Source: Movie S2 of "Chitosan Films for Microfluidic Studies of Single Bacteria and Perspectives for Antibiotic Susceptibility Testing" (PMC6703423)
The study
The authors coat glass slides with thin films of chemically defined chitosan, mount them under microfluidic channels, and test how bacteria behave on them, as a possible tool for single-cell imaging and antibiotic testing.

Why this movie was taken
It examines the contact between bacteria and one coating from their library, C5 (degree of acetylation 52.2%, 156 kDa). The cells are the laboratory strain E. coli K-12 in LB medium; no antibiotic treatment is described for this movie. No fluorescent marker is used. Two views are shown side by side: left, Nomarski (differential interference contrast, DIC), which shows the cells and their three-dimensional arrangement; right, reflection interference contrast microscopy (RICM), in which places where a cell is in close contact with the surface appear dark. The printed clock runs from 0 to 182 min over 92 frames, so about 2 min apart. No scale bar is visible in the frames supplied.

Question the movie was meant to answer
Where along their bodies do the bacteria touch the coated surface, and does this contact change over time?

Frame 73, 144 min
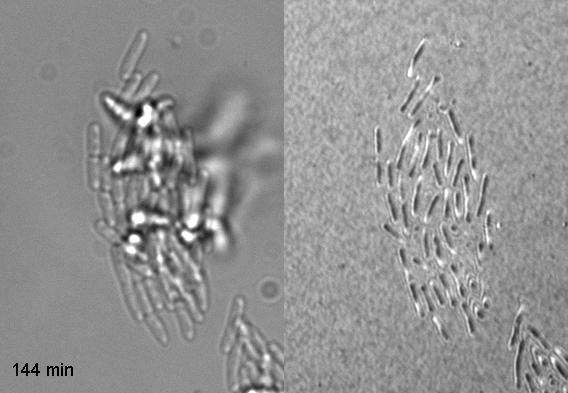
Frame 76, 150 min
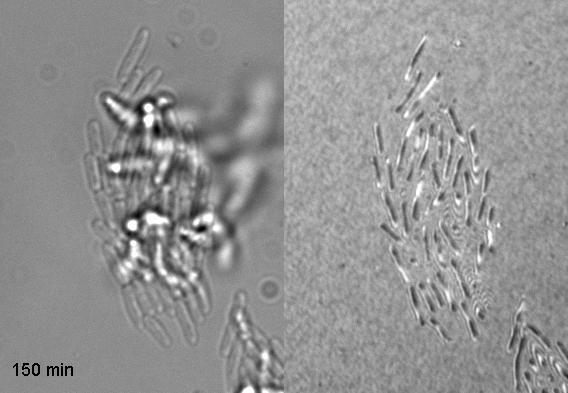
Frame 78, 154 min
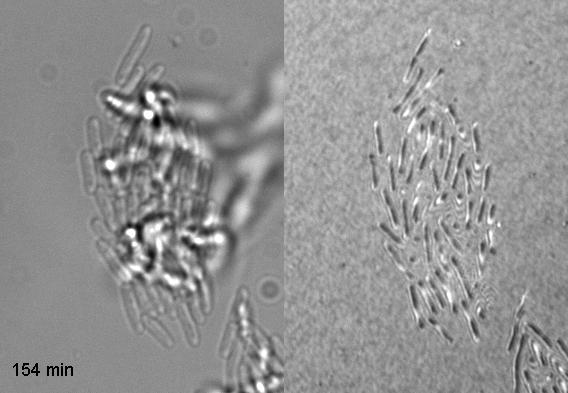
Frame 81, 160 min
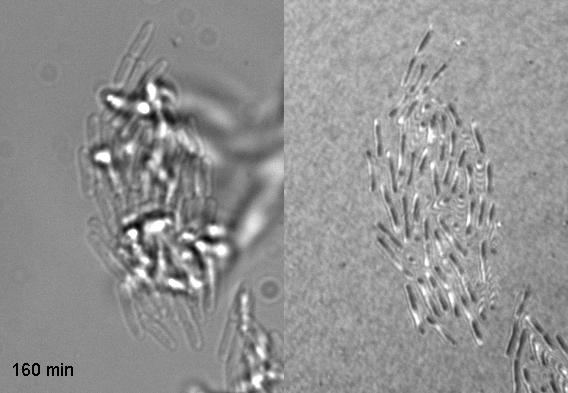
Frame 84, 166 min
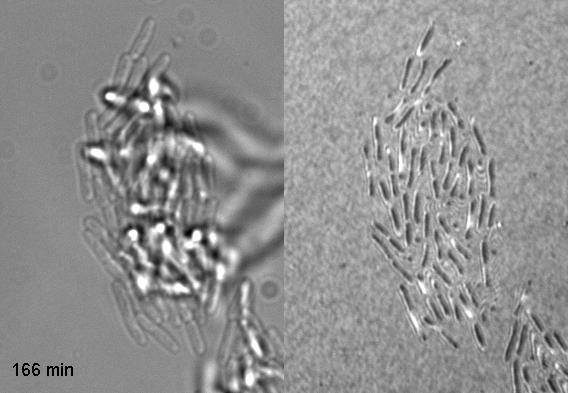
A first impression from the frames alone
Long, curved, out-of-focus strands extend from one side of the colony, resembling streamers. Seen: blurred bodies appear beyond the right flank by about 136-140 min. By 150-182 min they form long curved bands many cell lengths long, with no contact strip beneath them in RICM, and they change direction between 160 and 170 min. No comparable bands appear on the left. Inference: cells may remain joined end to end or through adhesins and be drawn out by flow, a streamer-like structure beginning from a colony of limited size. K-12 strains can express antigen 43 or fimbriae, but neither is shown here.

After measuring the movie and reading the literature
Raised cell strands overhang one colony flank
In one small E. coli colony growing on chitosan, out-of-focus strands, probably chains of cells lifted off the glass, overhang one side after about two hours; whether growth or flow lays them there was not tested.

What cannot be settled comes first. There is no z-stack, no flow reversal and no septum stain, and the paper does not give flow direction or say that flow ran in this RICM session. So the cause of the strands is untested, and the finding rests on one fully visible colony.

The bands themselves are real. Until about 128 min the medium to the right is empty; then blurred bodies grow out of bright, upended cells on that flank and reach the image edge by 146 min. Signal in the right strip rises about twentyfold while the left strip stays at background until the last frames. No RICM contact strip appears beneath them; the upper-right box changes no more than a strand-free box, although the same measure is two to three times larger in the colony. The lower-right box rises more, but it contains colony edge. Adherent cells stay sharp, so focus loss is not the cause. Only 3-4 cell lengths are in view.

Does flow draw them out? Evidence points both ways. The upper and lower bands differ by 58-99 degrees in 7 of 24 frames, and the lower chain turns about 125 degrees in 12 min before folding back, which is hard to square with one steady flow. But in the other 17 frames they agree within 47 degrees, both turn clockwise around frames 81-86, the late upper bands are nearly parallel, and all lie to the right. A flow bias therefore stays plausible (about 30%), and a mixture is possible. The tip speed, about 0.4 um/min, could be growth of a 21 um chain at the reported 39-min doubling, but tilting would give it too.

My preferred reading, about 60%, is growth from a tethered pole under crowding. One of five other movies, S6, shows the starting step at two edge sites, with a cell tilting up and pivoting on its pole and a later pole-anchored fan. That is a clinical strain, the raised parts are short, and most edges stay flat. The long bands repeat in none of five; Klebsiella shows none, and three movies are too short or drug-treated.

The source paper reports the general event, upward growth of pole-attached cells; Fig 2b crops the strands away, and Fig S1B shows a raised chain on another coating. Pole adhesion driving three-dimensional growth is known (PMC5856753). Opened streamer papers describe flow-aligned filaments at stresses at least tenfold higher. What is left is a small new case: suspended, swinging strands on one flank of one colony. Adhesins remain untested.

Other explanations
(1) Strands drawn or combed by flow, as the first reader proposed: ~30%. For: one-sidedness; agreement within 47 deg in 17 of 24 frames; joint clockwise turn around frames 81-86; near-parallel late bands; Methods state a work flow of 3 ml/h, ~0.063 dyn/cm2 by the paper's formula (my arithmetic). Against: 58-99 deg disagreement in 7 of 24 frames; a lower chain that turns ~125 deg in 12 min and folds back by the colony, slow for a freely hinged body at ~8.8 per s shear (inference). The flow is given for phase-contrast chambers; its direction, and its use in this RICM session, are not stated. A mixture of growth and flow is quite possible. (2) Defocus halo of cells lying on the colony: ~5%; against, discrete swinging bands reach about 70 px past the earlier edge, on one side. (3) Optical artefact or focus drift: ~2%; against, adherent cells stay sharp, left strip flat, dust ring fixed to 0.5 px through frame 84. (4) Chains caught from the medium or the neighbour: ~3%; against, continuous outgrowth; for, the neighbour's own strand and the merging of colonies by frames 86-92 mean the late lower-right signal is partly not this colony's. Ag43, fimbriae, curli or DNA: untestable here.

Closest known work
Nearest opened: PMC5856753 (passages): E. coli adhesion is strongest at old poles and drives rearrangement and second-layer onset; its introduction says microcolonies at solid-liquid interfaces become 3D after very few divisions. Same escape by pole adhesion; differs in agarose confinement and no free strands. Left as new: only that, in one colony, raised strands overhang one flank and swing. PMC6703423 (opened): this movie; 3D escape reported, strands not. PMC11735801 (passages): B. subtilis pillars with flow-aligned streamers at 0.068-0.67 Pa over days; here ~0.006 Pa at most if the stated flow ran, and hours. PMC9380405 (passages): streamers only at 5.6 Pa, along flow, other species. PMC9605341 (passages): early biofilm mechanics in flow chambers including E. coli; no strands in passages read. Abstracts only: PMC4208374 (E. coli planar-to-bulk transition under agarose), PMC12511318 (Eib-driven chains).

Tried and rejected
Tried: flow direction from S6 and S5 (not obtained: S6 raised cells have no single direction, S5 shows only single cells). Direction comparison as a test against flow: weak, since only 7 of 24 frames strongly disagree and boxes mix bands with colony edges; I withdraw my earlier statement that flow as sole aligner is rejected. Defocus halo, focus drift and hidden contact judged unlikely (see rivals). Discarded: dust-ring drift at frames 85 and 90 (strands overlap the patch) and the RICM spot tracker (no fixed particle found). Chain/rosette searches gave nothing relevant beyond Eib chains.

